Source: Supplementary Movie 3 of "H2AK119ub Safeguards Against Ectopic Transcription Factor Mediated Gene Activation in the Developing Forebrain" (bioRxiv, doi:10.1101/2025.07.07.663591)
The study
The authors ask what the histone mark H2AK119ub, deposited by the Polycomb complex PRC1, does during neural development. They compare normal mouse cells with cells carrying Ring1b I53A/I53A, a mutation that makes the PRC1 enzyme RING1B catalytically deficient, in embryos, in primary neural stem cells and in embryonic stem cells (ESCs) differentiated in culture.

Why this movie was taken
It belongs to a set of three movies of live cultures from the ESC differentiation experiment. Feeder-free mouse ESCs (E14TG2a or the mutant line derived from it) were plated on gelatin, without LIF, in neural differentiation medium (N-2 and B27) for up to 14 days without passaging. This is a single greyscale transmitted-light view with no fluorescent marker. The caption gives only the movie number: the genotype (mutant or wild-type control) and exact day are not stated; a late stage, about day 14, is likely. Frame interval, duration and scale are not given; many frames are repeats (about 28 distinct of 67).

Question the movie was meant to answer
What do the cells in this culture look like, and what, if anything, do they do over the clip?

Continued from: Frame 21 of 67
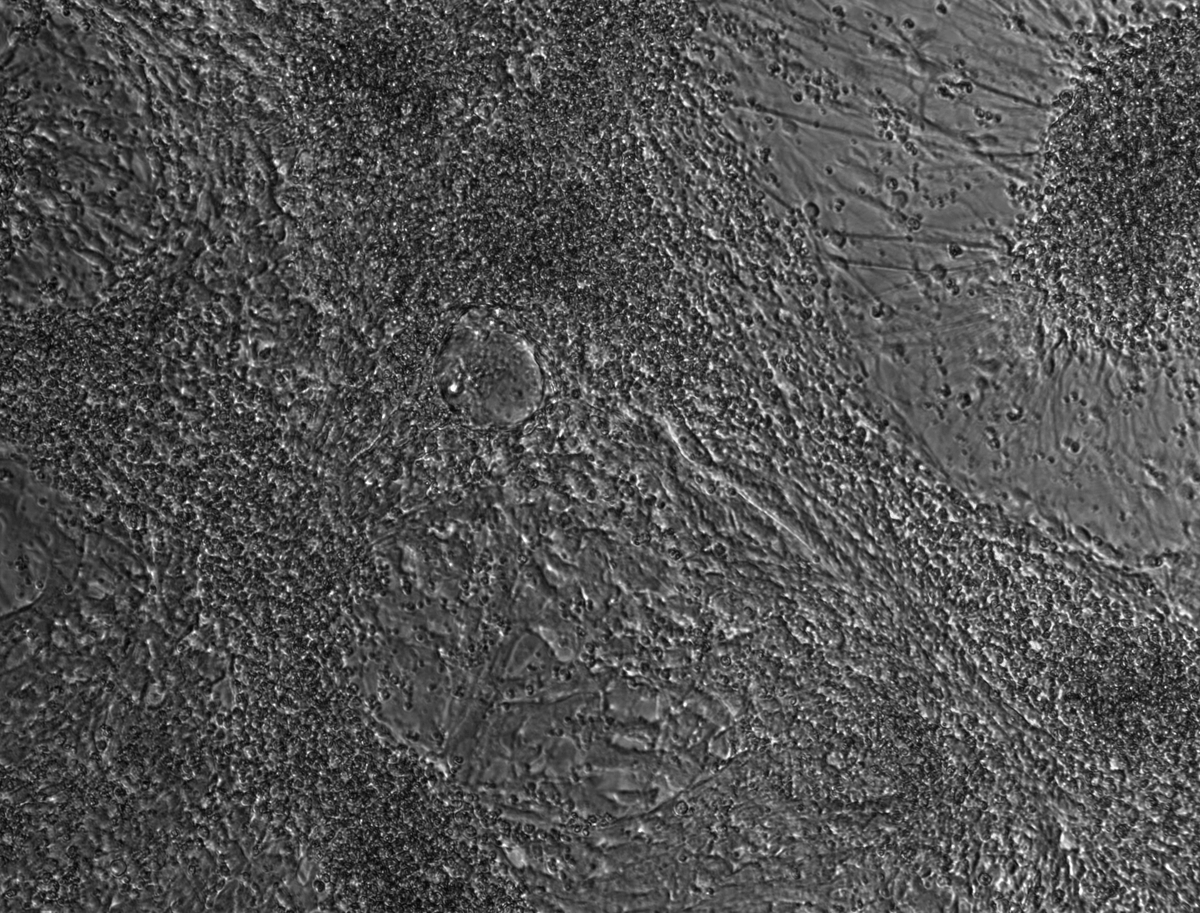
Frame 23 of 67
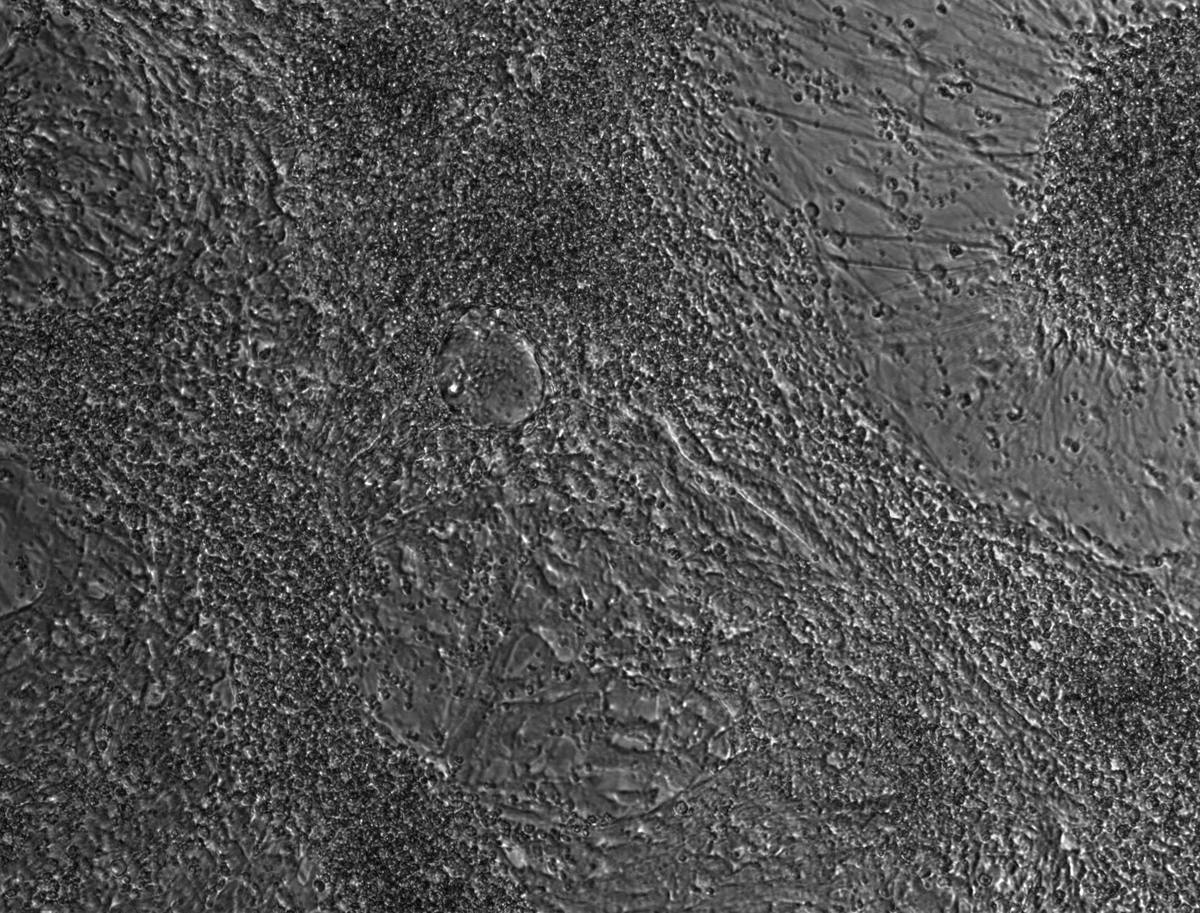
The tissue stays at rest, with no new contraction in this interval. Cells in the stream beside the flat sheet remain individually resolved, the bright cell there keeps its place and neighbours, and the cyst stays rounded with its bright spot inside the rim. Because both the cyst and the surrounding cells lie where they lay between earlier bouts, and not in the drawn-in positions of peak shortening, the contractile cells are relaxed and not holding tension.

A quiet phase has now followed each of the three broad bouts, which fits heart-like muscle in which calcium stays low while pacemaker-like cells slowly depolarise toward the next action potential; neither voltage nor calcium is measured here. Each rest so far has lasted two to three frames, about as long as the movement itself, though not in known seconds. If the rhythm holds, the next bout should begin at about frame 24 or 25, with the far left and the central mound among the first tissue to move.

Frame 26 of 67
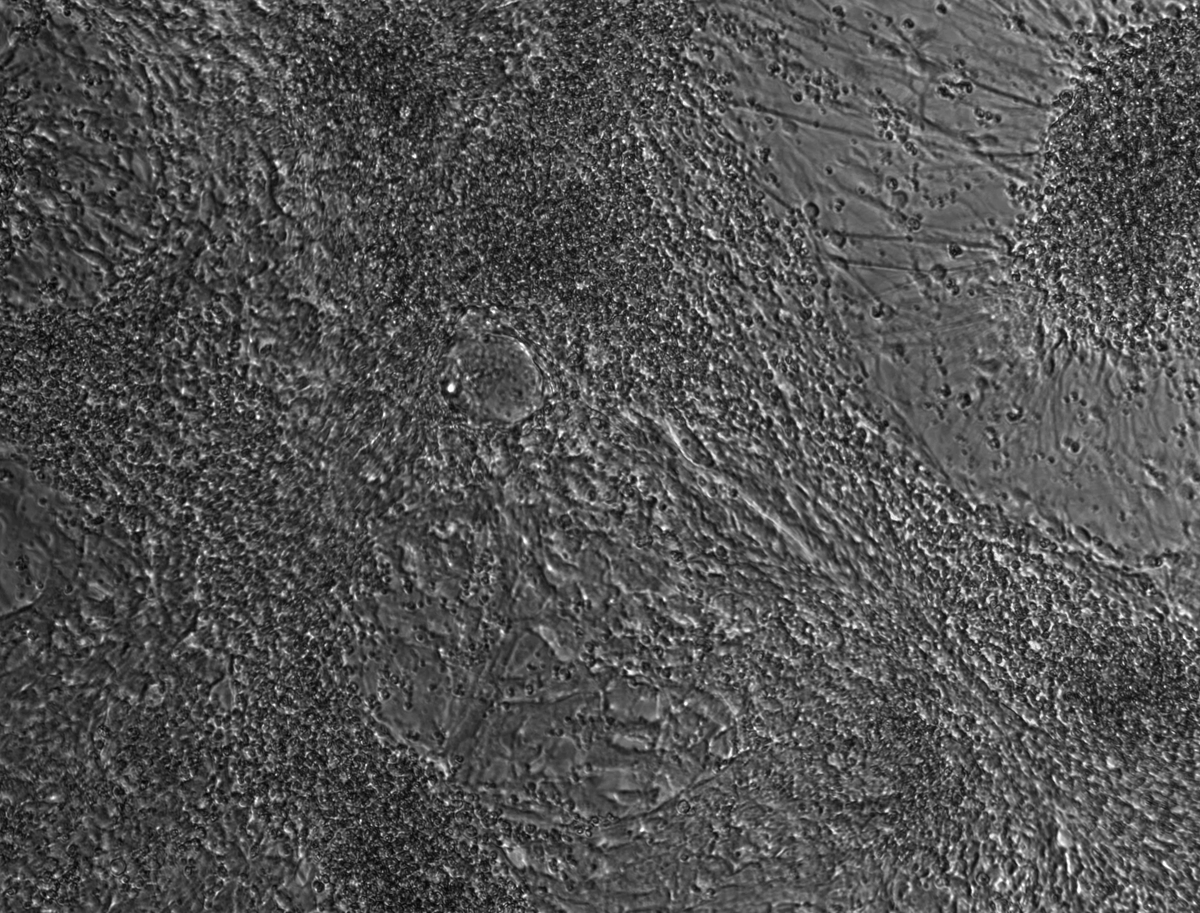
The tissue rests through frame 24, then contracts again from frame 25, inside the window I predicted. Broad bouts now begin at frames 5, 12, 18 and 25, so rhythmic beating is well supported. Spontaneous depolarisation of pacemaker-like cells driving coupled, probably heart-like muscle would explain it; the true rate remains unknown.

This onset is caught earlier than any before it, and shows where movement begins. At frame 25 the thin tissue on the far left streaks most, with the left side of the central mound and the lower-right border of the field weaker, while the cyst is still rounded and the band beside it is only slightly softened. Several separated regions therefore start within one frame, as expected if excitation spreads faster than the camera samples or enters from beyond the field.

One frame later, cells left of and below the cyst smear along their usual diagonal and have moved most of the way toward their peak, the stream toward the lower right moves, and the cyst's upper-left wall draws inward to its nearly stationary bright spot. Frame 18 began in the same regions, so it probably caught a slightly later point of this phase. Early motion alone cannot locate the pacemaker. The flat sheet stays still.

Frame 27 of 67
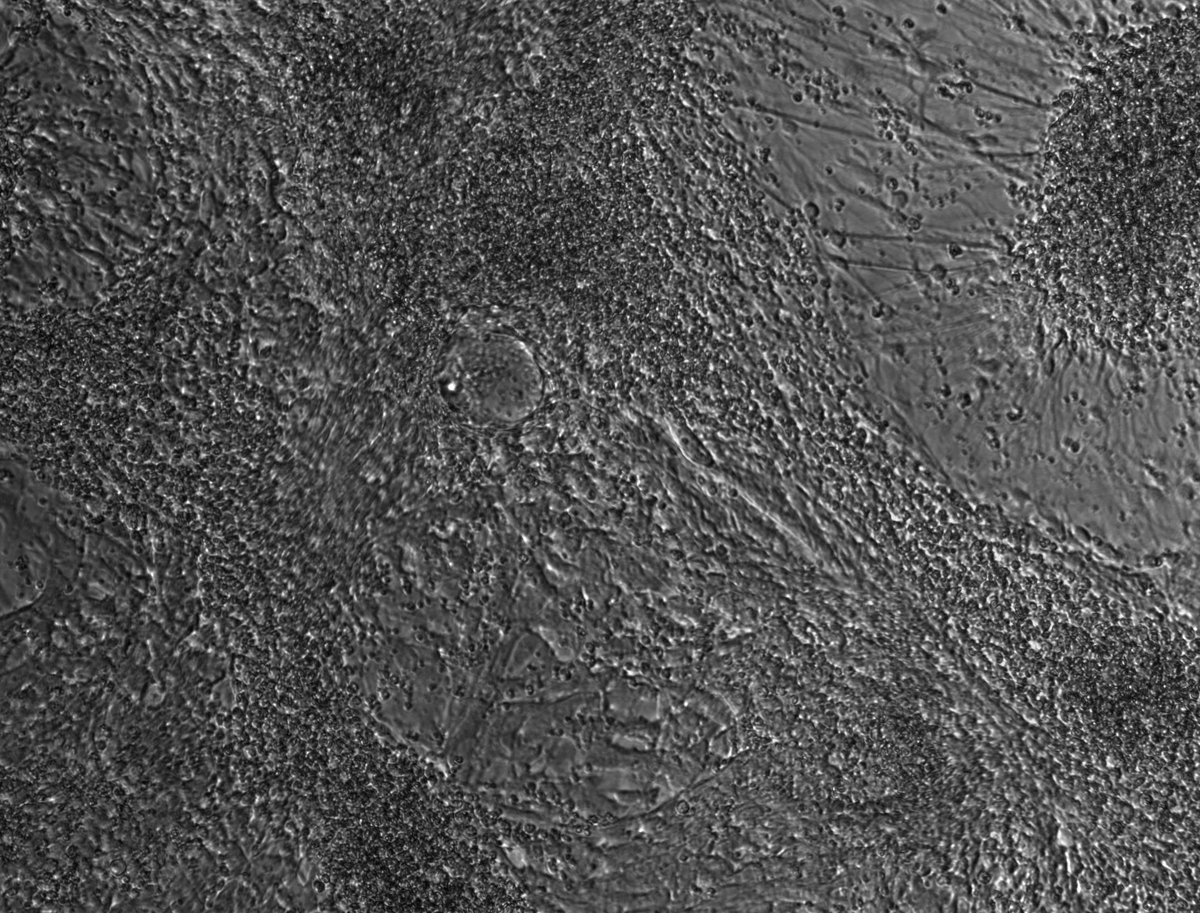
The left side of the culture is releasing while the lower right reaches full shortening. The cyst's left wall has started outward again, leaving the nearly stationary bright spot closer to its resting place inside the rim, although the upper contour is still largely drawn in; cells directly below it are resolved again. The band to the left and lower left smears more strongly than a frame ago, and it has already come part of the way back from its peak, so stretched matrix and neighbours are pulling it home as calcium falls and myosin releases actin. The thin far-left tissue is almost at rest, whereas the lower-right cells have moved farther along their stream than a frame ago.

A patch in the upper central mound streaks again while swinging away from the position it held a frame ago, so two episodes of motion within one beat represent shortening and then recoil.

The same staggered order appeared at frame 13, which strengthens the case for a stereotyped, heart-like beat with a lag across the field. The remaining pull should fade over the next frames, ending at the lower right. The flat sheet remains still.

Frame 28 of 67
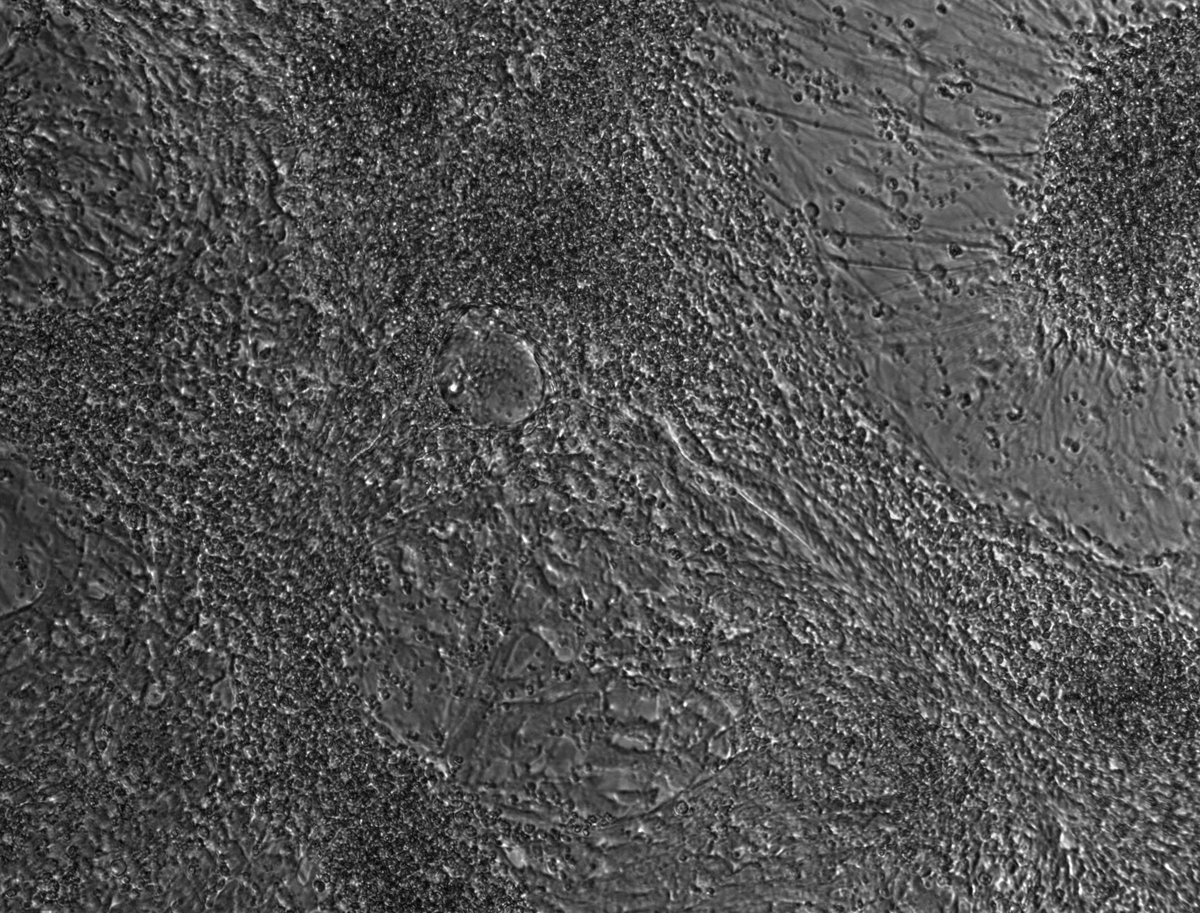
The tissue has largely relaxed on the left, but the fourth broad bout is not quite over. Cells on the left of the central mound and in most of the band left of and below the cyst, smeared a frame ago, are resolved again, with faint diagonal softness at the band's lower end. The stream from the cyst toward the lower mound, and the cells beyond it at the lower right, are still clearly streaked; they have come back about three quarters of the way from their peak, so this is recoil. Full rest has therefore not arrived by frame 28. This bout's onset was caught earlier than the others, so it looks longer, and the frame sits at about the same point in the cycle as frame 14.

Calcium removal would now have freed most myosin from actin, leaving stretched matrix and neighbouring cells to restore the resting shape. The cyst shows this best: its upper-left wall again forms a clear curve well outside the nearly stationary bright spot, after being largely drawn in a frame ago.

With the band sharp, a thin strand runs through it along the streaking axis. It may be matrix or an elongated cell that carries the pull, though the strand's identity is unknown.

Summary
The culture contains a crowded tissue in which contractile cells, probably heart-like muscle, beat rhythmically throughout the 67 frames and drag their neighbours with them. Excitation presumably spreads through gap junctions, and the resulting calcium rise lets myosin pull on actin; none of this was measured. The movie opens late in one beat (frame 1 matches frame 14). Further beats begin at frames 5, 12, 18, 25, 32, 38, 44, 52 and 61, with another starting at 67. The mean spacing is about 6.7 frames, once an apparent extra jerk at 54–55 is discounted because those frames repeat 52–53. One short interval is followed by a long one around frames 44–52, either a beat-to-beat variation or a timing fault in the file. Other rest frames are separate exposures, so the pauses are real, but the missing frame interval prevents a rate in seconds.

Within each beat the tissue shortens and springs back. At the peak (frames 6 and 19) some cells are carried by up to about 7% of the cyst's diameter. The band left of the cyst moves toward it and the central mound, while the two ends of the right-hand stream converge. The cyst's upper-left wall is drawn in and then rounds out. Cells return to nearly the same places even by frame 60, so the pull is elastic and no net migration is evident. The flat sheet stays still.

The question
The cells form dense mounds, aligned streams, a thin flat sheet and a cyst-like structure, without an obvious neurite network. Part of the tissue contracts and relaxes repeatedly, best seen in frames 4–8 and 17–21; comparing 19 with 23 shows the cyst drawn in and then rounded. The movie answers clearly what the culture does. It answers only partly what the cells are: rhythmic, coupled beating favours cardiac-like muscle and thus a non-neural, mesodermal fate, but skeletal muscle is not excluded, since spontaneously contracting myotubes can arise beside neurons in neurally induced pluripotent cultures (PMC4672046).

Escape from neural fate would fit weakened PRC1 repression in a mutant. In other work, human cells with RNF2 (RING1B) variants that lower H2AK119ub form unexpected mesenchymal cells during neural differentiation (PMC12363927), and loss of the PRC1 subunit RYBP derepresses non-neural genes (PMC10630410). In undifferentiated ESCs, however, the I53A mutation leaves most repression intact (PMC4579347). The two companion movies also show repeated contractions in part of their fields. No genotype is stated here for any of them, so this set offers no identifiable non-beating control and causation is not tested.

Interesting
1. Each beat has a repeatable order. The thin tissue on the far left shows the strongest early movement (frames 25, 38 and 67), with the left of the central mound starting almost together with it; the band beside the cyst then peaks, and the lower-right stream peaks and relaxes last. Confidence is high for the order, low for its cause: excitation may arrive from outside the field, or tissue stiffness may set the lag. Fast calcium or voltage imaging would separate these; gap-junction blockers or HCN-channel inhibition would test coupling and pacing.

2. The cyst deforms passively and recovers, while its bright spot barely moves. It may be an epithelial lumen tethered on one side. I am fairly confident of the deformation, but not of its structure. Staining for ZO-1, laminin and lineage markers, then cutting nearby tissue, would test this.

3. The flat sheet stays still beside beating tissue, with fibres running toward a mound that is also still. It may be uncoupled or strongly anchored, perhaps stromal cells. Confidence is high for stillness, low for cause. Dye transfer, connexin-43 and focal-adhesion staining, and traction-force microscopy would separate these; cardiac troponin T, MYOG and TUBB3 would map fates in both genotypes.

